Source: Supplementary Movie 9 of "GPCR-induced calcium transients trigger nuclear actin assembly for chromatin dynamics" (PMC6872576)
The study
The authors film actin in living NIH3T3 mouse fibroblasts while adding receptor ligands or drugs that raise intracellular calcium, and test whether the formin INF2, an actin regulator previously linked to calcium signalling, has a role in the nucleus.

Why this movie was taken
It shows cells in which INF2 was knocked out by CRISPR/Cas9; a companion film shows CRISPR control cells given the same treatment. The calcium ionophore A23187 (750 nM) is added at time zero. All cells stably express nAC-GFP (gray), an anti-actin nanobody with a nuclear localization sequence. Some were also transfected with AC-mCherry-NES (red), an actin probe with a nuclear export signal that reports cytoplasmic actin. Cells positive for both were the ones counted. Left panel: gray channel alone; right panel: the same field with red added. Live confocal imaging, one frame every 5 s, 00:00 to 03:00 (min:s) on the printed clock. Scale bar 20 µm.

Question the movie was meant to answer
What, if anything, happens to the nuclear and cytoplasmic actin signals after A23187 in cells lacking INF2?

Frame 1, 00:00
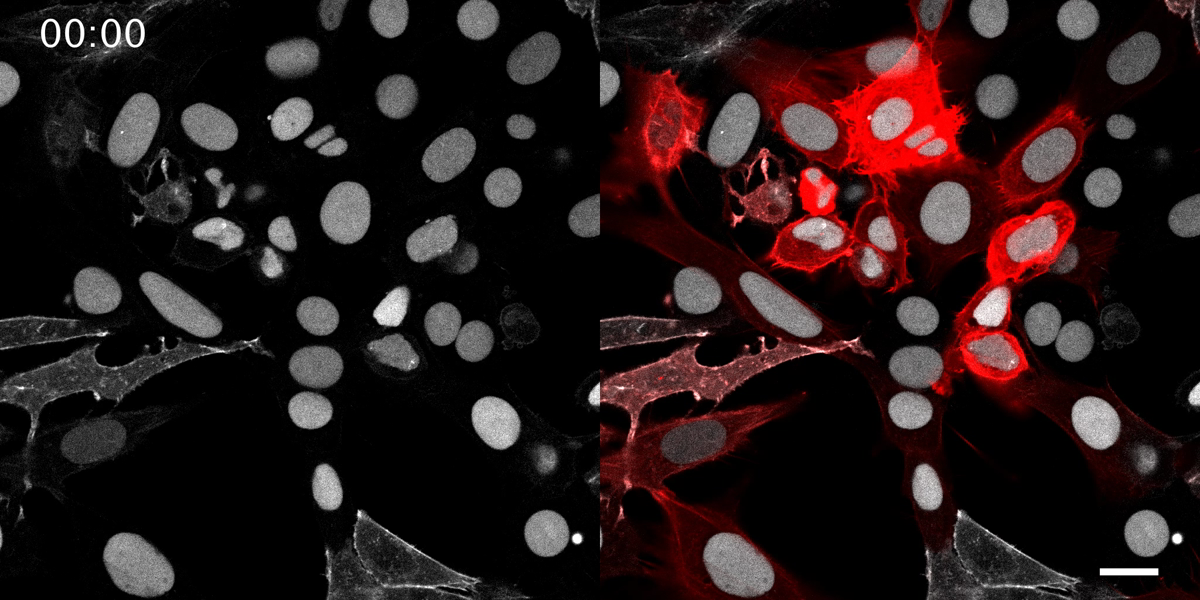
These fibroblasts hold actin in two compartments separated by the nuclear envelope, each with monomers that can be assembled into filaments. From other work, importin-9 with cofilin brings actin into the nucleus and exportin-6 with profilin removes it, while formins drive filament growth. INF2, partly anchored on the ER, which is continuous with the outer nuclear membrane, is known in other cells to build a brief perinuclear actin meshwork within a minute or so of a calcium rise, while cortical actin thins. A23187 carries calcium across membranes and so bypasses receptors; the knockout tests whether either compartment can respond without INF2.

At time zero, nuclear actin looks resting: nAC-GFP fills most nuclei evenly, with no filament network, only occasional bright dots that may be probe aggregates. Cytoplasmic actin is already organised without INF2, since AC-mCherry-NES marks cell edges, spiky protrusions and fine fibres, with no consistent bright ring hugging the nuclei. Transfection levels vary widely, and the brightest cells are too saturated to judge such a ring. Several cells have lobed or multiple nuclei, probably reflecting stress or faulty division. A few carry nAC-GFP along their cortex with little in the nucleus, so their probe is mislocalised and says little about nuclear actin.

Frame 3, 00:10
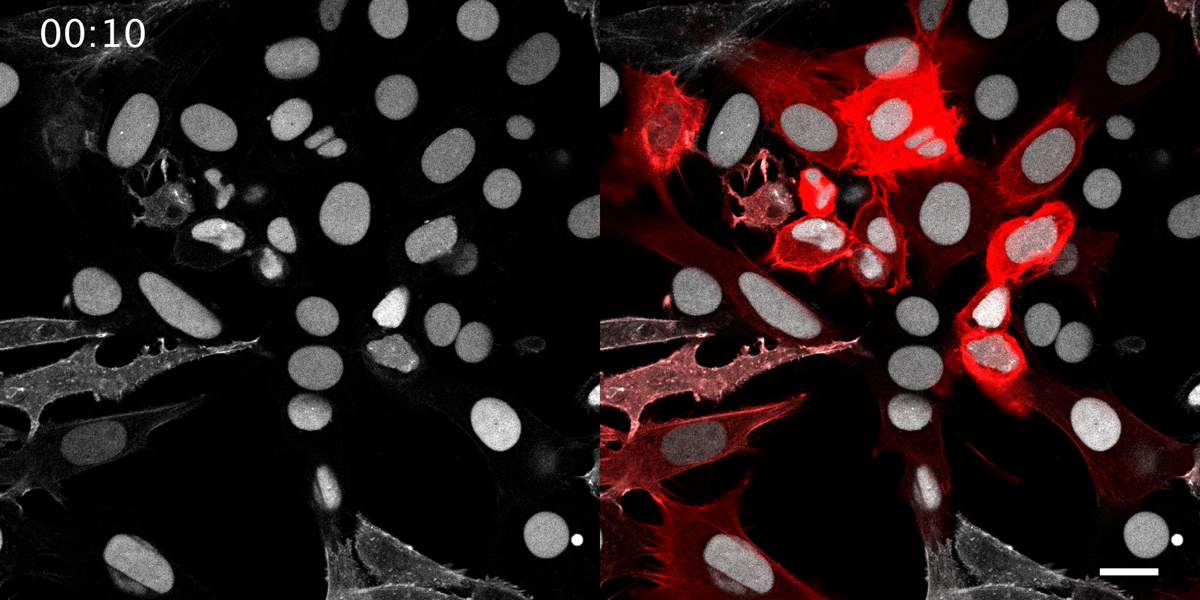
The knockout cells show no convincing actin response in the first 10 s. Most nuclei keep the same even nAC-GFP fill, with no filament network and no rim signal, and AC-mCherry-NES shows no new ring around them. This is still early: in other cells the INF2-driven perinuclear burst takes tens of seconds, and the ionophore may still be mixing and loading calcium.

The sudden change between 5 and 10 s is probably a focal drop toward the substrate, strongest along the lower edge, where flat cells now show broad basal sheets with spiky margins. Two lower nuclei now show streaks or a groove. These are more likely folds of the envelope near the nuclear underside, perhaps pressed in by stress fibres, than new filaments, although rapid contraction cannot be excluded. Bright specks in one neighbouring nucleus are worth following for the same reason.

The rounded, blebbing cell toward the right, distinct from the upper left one with branched processes, is less easily dismissed. Its outline falls to less than half its area in the same 5 s while the nuclei beside it barely change. Focus may contribute, but it is probably loosely attached or dying, and may have shifted or shrunk after the addition.

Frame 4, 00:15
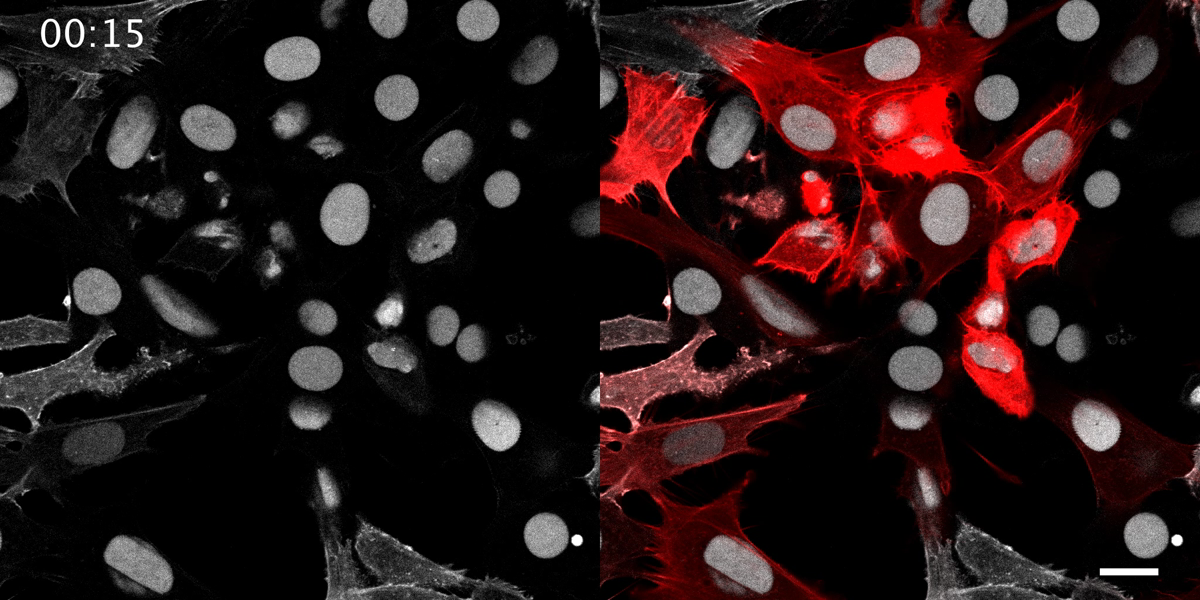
The knockout cells still show no actin response that can be credited to calcium. What differs is the level at which they are cut. The upper and middle cells now show their undersides, while those along the lower edge are nearly identical to 10 s. That pattern fits one focal drop partway through the previous line-by-line scan, and makes the rapid contraction left open earlier less likely.

The lower plane shows the adhesive machinery that these fibroblasts keep without INF2. In the upper left cell, AC-mCherry-NES marks parallel stress fibres passing under the nucleus and spiky, probably retracting margins. Such bundles can press into the nuclear envelope, so the new grooves and blurred ends of neighbouring nuclei are probably indented or grazed undersides. The rounded cell's branched processes largely drop out, probably because they lie above this plane.

Nuclei still cut through their middles keep an even nAC-GFP fill, without filaments, and no clear perinuclear ring has appeared.

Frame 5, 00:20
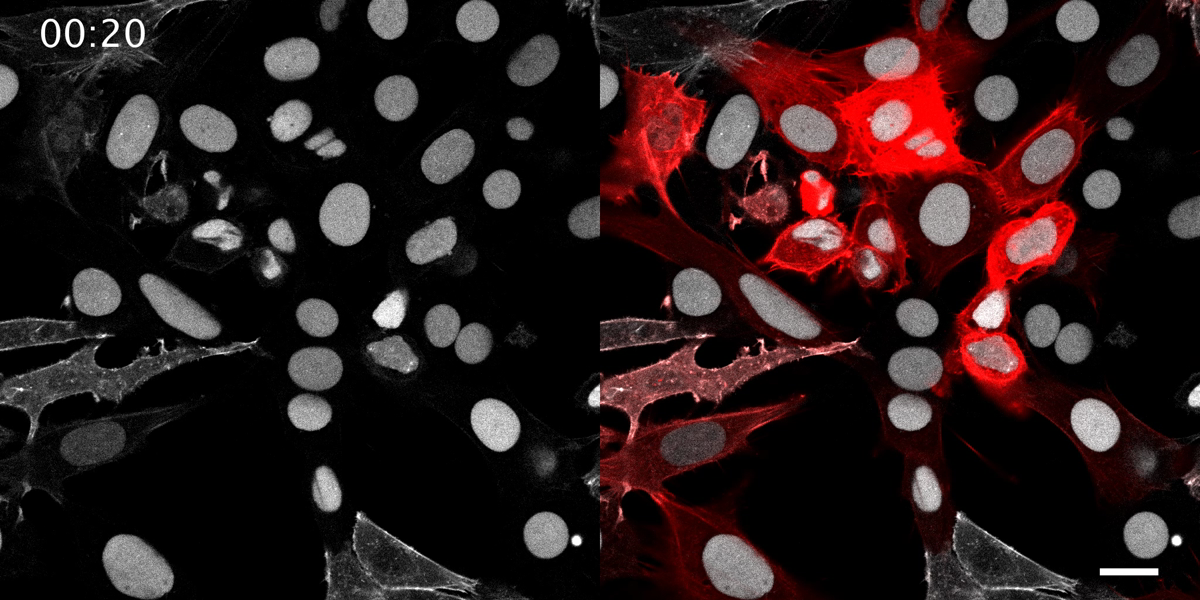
The knockout cells still show no calcium-driven actin assembly at 20 s. The focal plane has risen again, and this tests the earlier readings. Nuclei across the field regain crisp outlines and an even nAC-GFP fill, and the streaks in two of the lower nuclei have largely gone. This supports grazed or indented undersides over new filaments. The cleft in the small central cell's nucleus persists at the higher level, so that nucleus is probably truly folded or lobed. Two bright dots in an upper nucleus are isolated, probably probe aggregates.

In the upper left cell, the parallel stress fibres under the nucleus give way to a lobed nucleus that largely excludes AC-mCherry-NES. These basal bundles have probably dropped out of the section rather than disassembled, since the rounded cell's processes return at the same moment. The bright bands now encircling nuclei in the two compact cells on the right are probably thick cytoplasm and cortex cut in cross-section. Most other marked cells have no such band, so this is not convincing perinuclear assembly.

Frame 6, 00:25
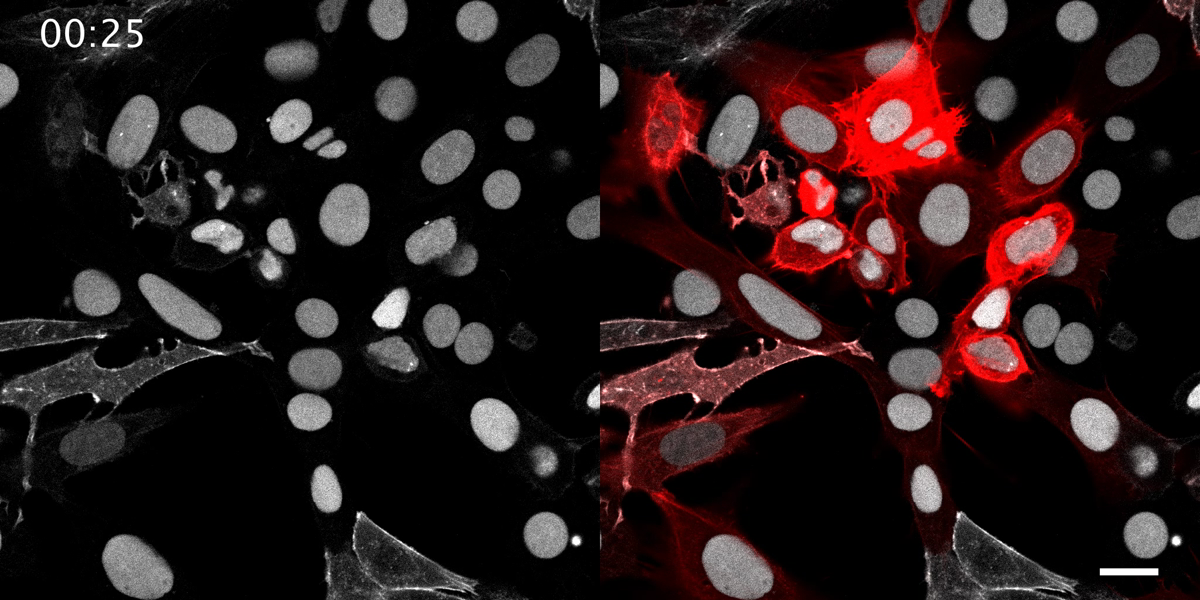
The knockout cells still show no calcium-driven actin assembly at 25 s. The section has climbed again, now cutting through the upper parts of many cells. Nuclei that were faint or unseen, probably in cells lying higher or on top of neighbours, come into view, while a few upper nuclei blur as if grazed near their tops.

The upper left cell is the likeliest false positive: AC-mCherry-NES now outlines a narrow body around its lobed nucleus, and the spread margin has faded. This is probably the cortex of the domed cell body rather than a perinuclear meshwork or sudden retraction, since the nearby rounded cell's branched processes become fuller in the same step and this outline resembles the one at time zero.

The small central cell's cleft reduces to a notch in a kidney-shaped nucleus, so it was probably a groove open toward the underside. The streak in the slim lower nucleus has also gone, leaving even nAC-GFP. Bright specks persist in the compact cells' nuclei without extending into filaments.

The blebbing cell toward the right is the exception. Its neighbours regain their starting appearance, yet it keeps about half its starting area although the sections at 20 and 25 s probably span the starting height, so it has probably shifted or shrunk rather than left the plane.

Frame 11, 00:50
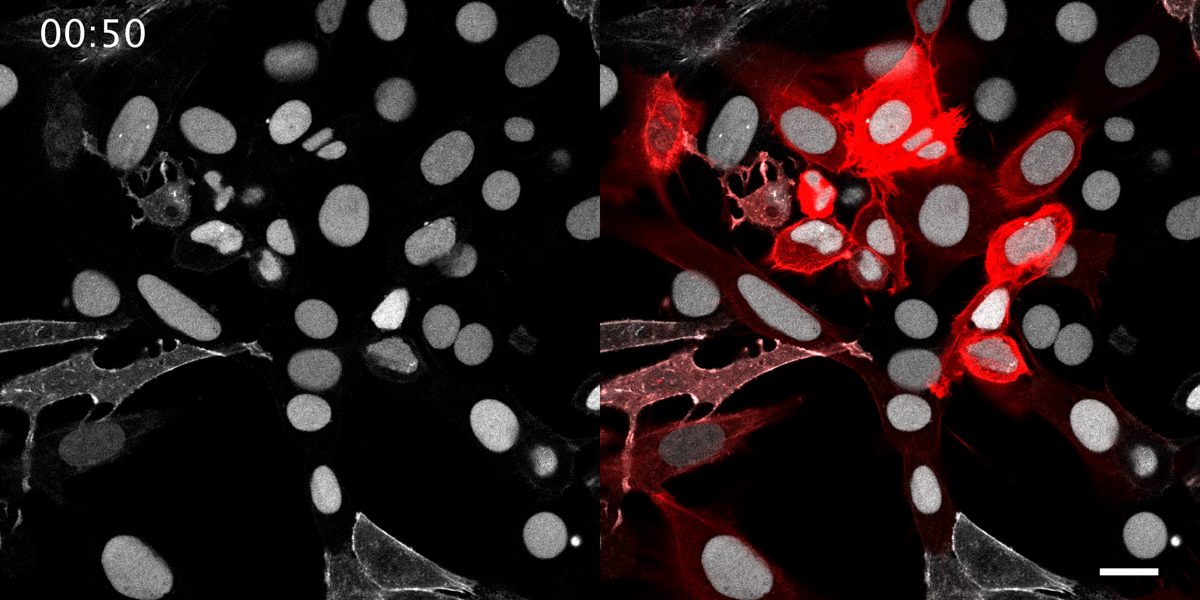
The knockout cells hold both actin compartments steady from 25 to 50 s, and because the focal plane now stays nearly constant, this is the first stretch where a lack of response carries real weight. Nuclei keep an even nAC-GFP fill with no filaments or rim, so no detectable nuclear assembly has occurred. AC-mCherry-NES builds no new perinuclear ring, and cell edges and spikes neither thin nor retract, so the cytoplasmic redistribution expected from other work is also missing. In the companion control film, by contrast, several nuclei, though not all, have built nAC-GFP filament networks at this stage.

The stability also supports the earlier readings. The upper left cell keeps its narrow outline, the bands around the compact cells neither grow nor fade, and the nuclear specks stay put, as expected for sectioned cortex and probe aggregates rather than a transient burst.

This fits INF2 being needed to turn raised calcium into actin assembly. However, calcium is not reported here. The control shows that the ionophore works at this dose, not that calcium rose in these particular cells.

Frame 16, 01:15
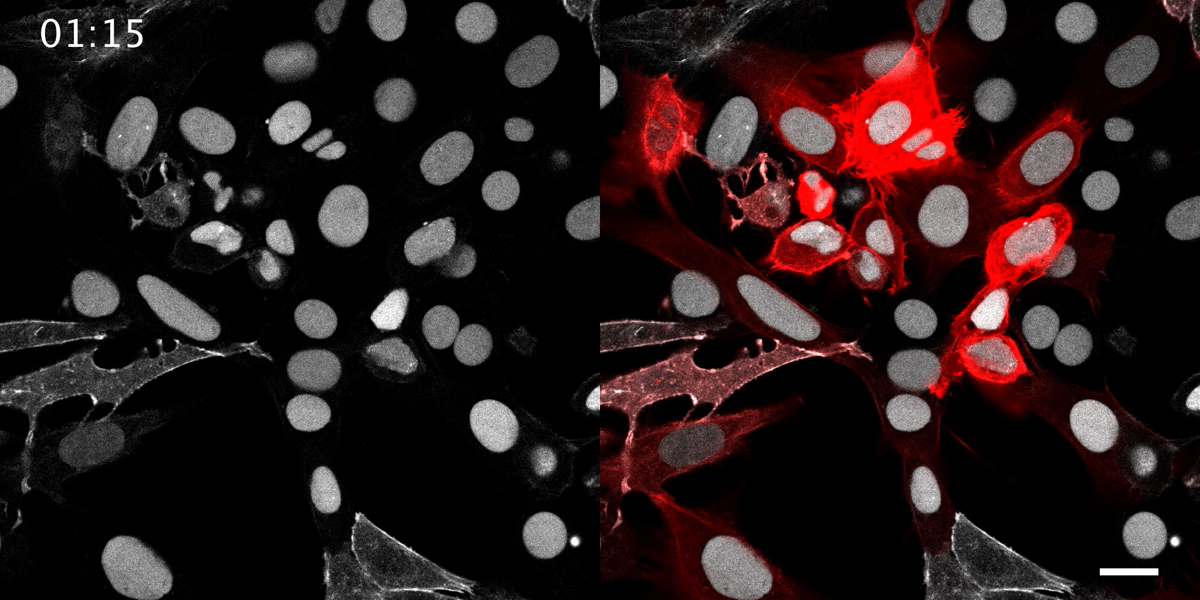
The knockout cells still assemble no detectable extra actin in either compartment between 50 and 75 s, and the focal plane nearly holds steady. In the companion control film, nuclear networks appear by about 20 to 25 s and the strongest peaks at about 35 s and is still visible now; at one frame every 5 s such a burst should not slip by. Nuclei here keep an even nAC-GFP fill, their specks fixed and without filaments growing from them, and AC-mCherry-NES forms no new perinuclear ring.

The cortex gives a second check. The cells with mislocalised nAC-GFP report cortical actin, and their bright margins neither thin nor retract, in agreement with AC-mCherry-NES in its own cells. A comparable control pair has lost more than a quarter of its edge signal relative to the interior, which fills with a fine meshwork. The upper left rounded cell's branched processes also persist.

Calcium can also drive contraction through myosin light-chain kinase, independently of INF2, yet no cell visibly contracts in this interval. The cells therefore offer no independent sign that calcium rose, so the control supports, but does not by itself prove, that the silence comes from losing INF2.

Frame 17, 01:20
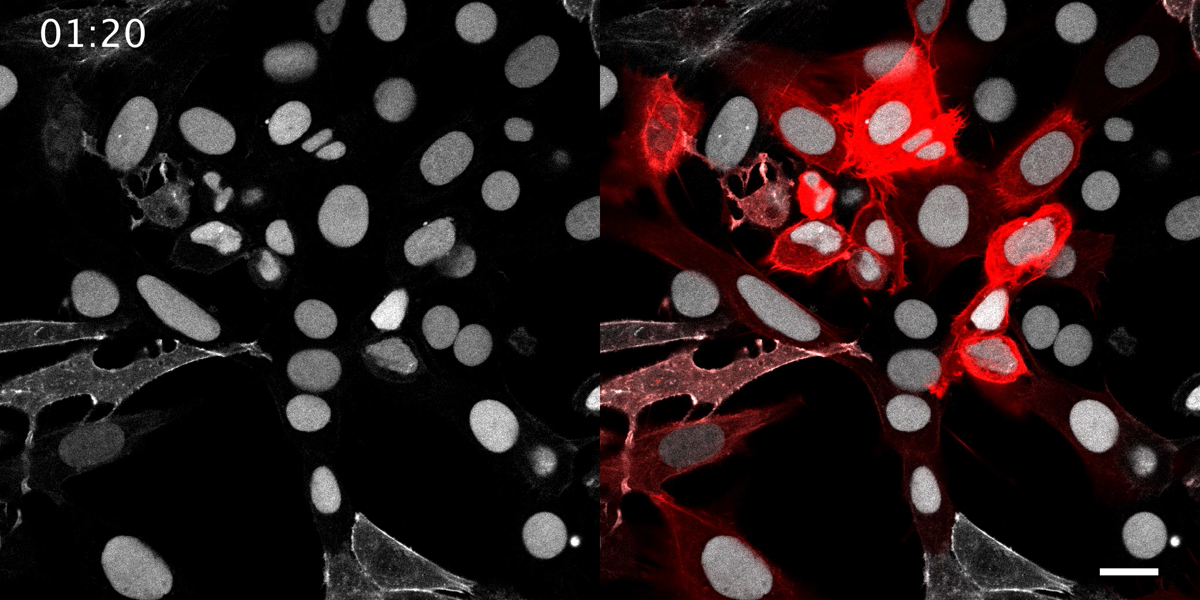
The knockout cells add no detectable actin filaments in either compartment in these 5 s. Nuclei keep their even nAC-GFP fill, and AC-mCherry-NES builds no new perinuclear ring, so the silence now extends to 80 s, past the usual rise time of the INF2-driven burst reported in other cells.

The small differences are best read as a slight focal change, probably downward. Fine AC-mCherry-NES fibres beside the slim nucleus sharpen a little, while the large upper nucleus with two dots loses faint mottling and looks more even. Filament growth would do the opposite, adding texture inside nuclei, and its two dots stay put. The compact lower cell's nucleus shows a somewhat crisper edge, but its neighbours do not, so this is probably its folded envelope cut at a new level rather than assembly at the rim.

Cortical margins and the rounded cell's processes hold their shape, giving no sign of contraction or cortical loss.

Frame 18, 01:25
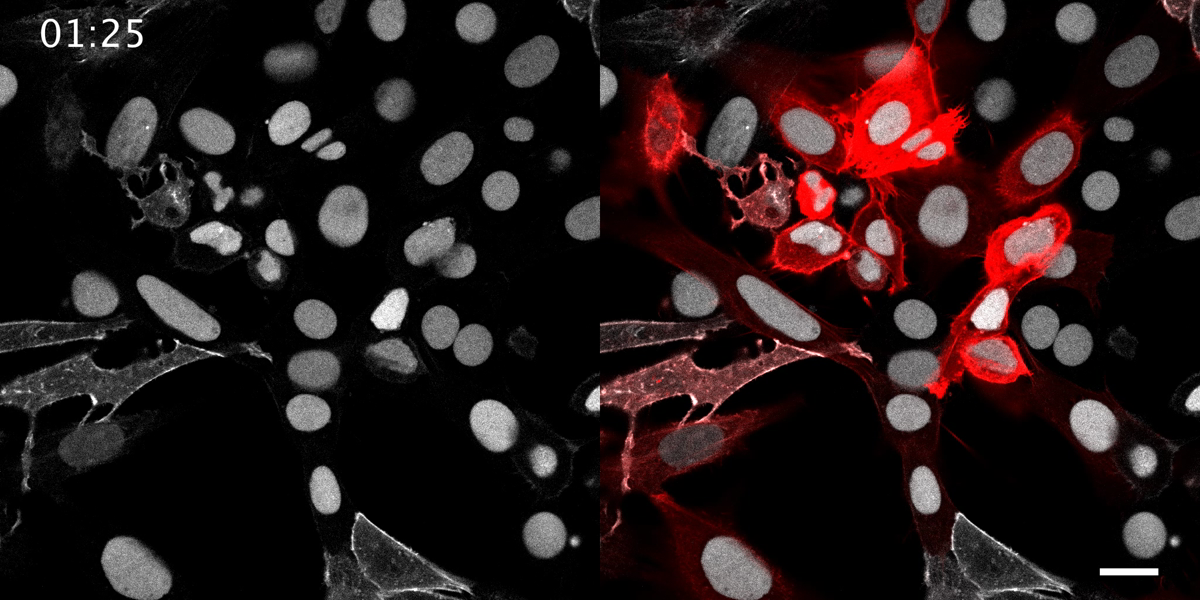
The knockout cells still show no calcium-driven actin assembly at 85 s. The large upper nucleus darkens, gains faint streaks toward one end, and one of its two bright dots dims, while the large central nucleus gains a shaded patch and the compact lower cell's nucleus a darker groove. Such texture could suggest new filaments, but these changes appear together with a small rise of the section: a high-lying nucleus beside a compact cell brightens while nuclei grazed near their tops fade, as in the climb at 25 s. The streaks and patch are therefore more likely uneven nuclear roofs than filaments. The dimmed dot probably sits lower than its partner, which stays bright. A dark spot sharpening at the tip of the slim nucleus is probably an indentation or nucleolus.

AC-mCherry-NES likewise shows changed margins and tufts of spikes around the brightest cell, probably protrusions standing above the substrate, without a new perinuclear ring. The short bright strands beside the upper left rounded cell's nucleus brighten in the same step, probably a cortical ridge coming into focus. The cortex of the mislocalised cells is unchanged.

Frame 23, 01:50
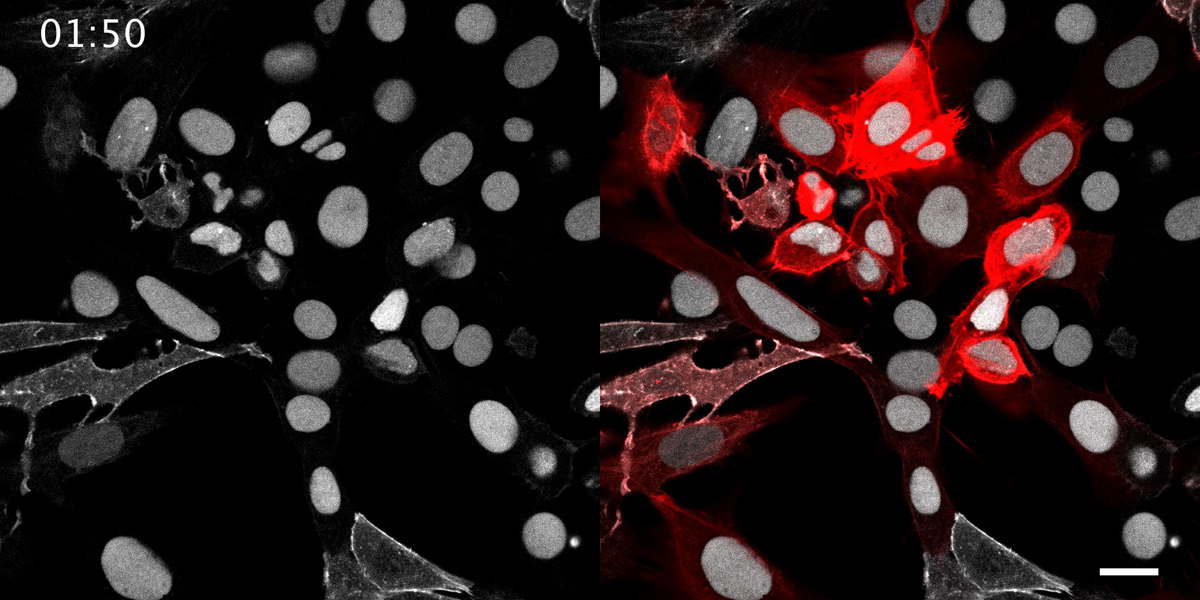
The knockout cells still assemble no detectable actin in either compartment between 85 and 110 s. The large upper nucleus is the best test: it gradually brightens again, its dimmed dot recovers within about 20 s, and its faint streaks soften without spreading or joining into a network. This fits the section settling slowly back down from the nuclear roof rather than filaments turning over. The compact lower cell's groove also remains. Most other nuclei keep an even nAC-GFP fill.

In the cytoplasm, AC-mCherry-NES forms no new perinuclear ring, and margins and spikes hold their positions. The short strands beside the upper left rounded cell's nucleus dim gradually from their level at 85 s, in step with the same settling, so they are probably a fixed cortical ridge passing through the section.

Any slower INF2-independent route from calcium to actin assembly, perhaps through other formins, has thus produced nothing visible by 110 s, provided calcium did rise.

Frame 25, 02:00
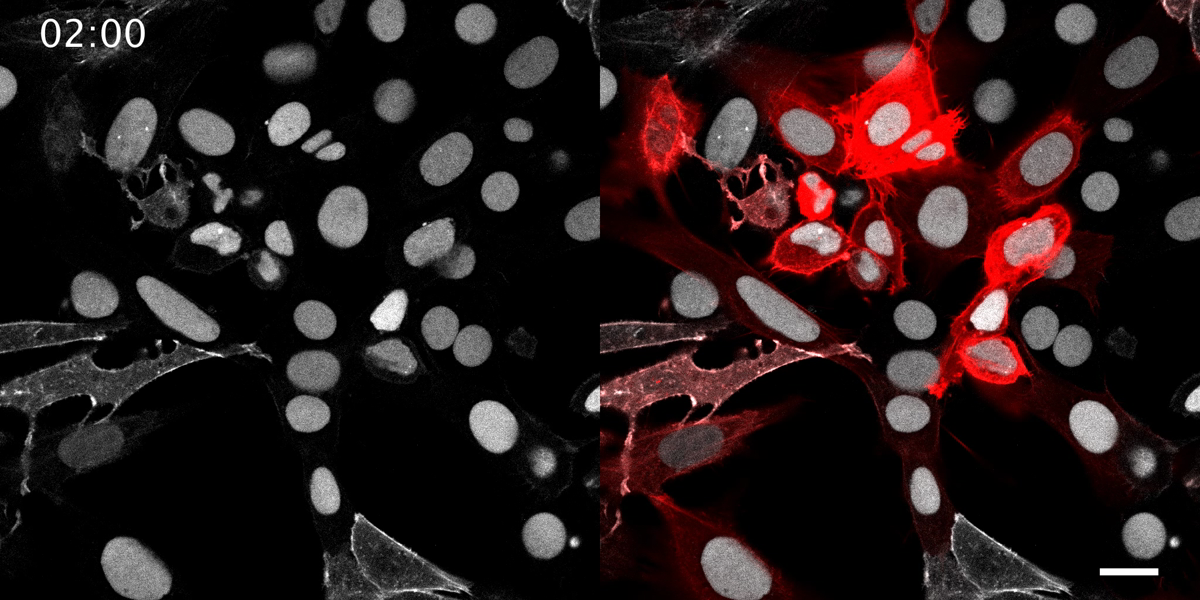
The knockout cells still assemble no detectable actin in either compartment between 110 and 120 s. Most of the change is a gradual loss of fine texture: the large upper nucleus brightens and loses some of its faint streaking while keeping both dots, the dark spot at the tip of the slim nucleus weakens slightly, and the short strands beside the upper left rounded cell's nucleus dim a little. Filaments disassembling in the upper nucleus could explain its smoothing alone, but not the slim nucleus's weakening spot. The section more likely continues its slow descent from the nuclear roofs toward the middles, which favours uneven roofs over filaments for those streaks.

In the cytoplasm, AC-mCherry-NES still builds no perinuclear ring, and cortical margins and spikes hold their positions. The cytoplasmic INF2 burst known from other cells would often be reversing by two minutes (PMC5140269), so these cells show neither its rise nor its recovery.

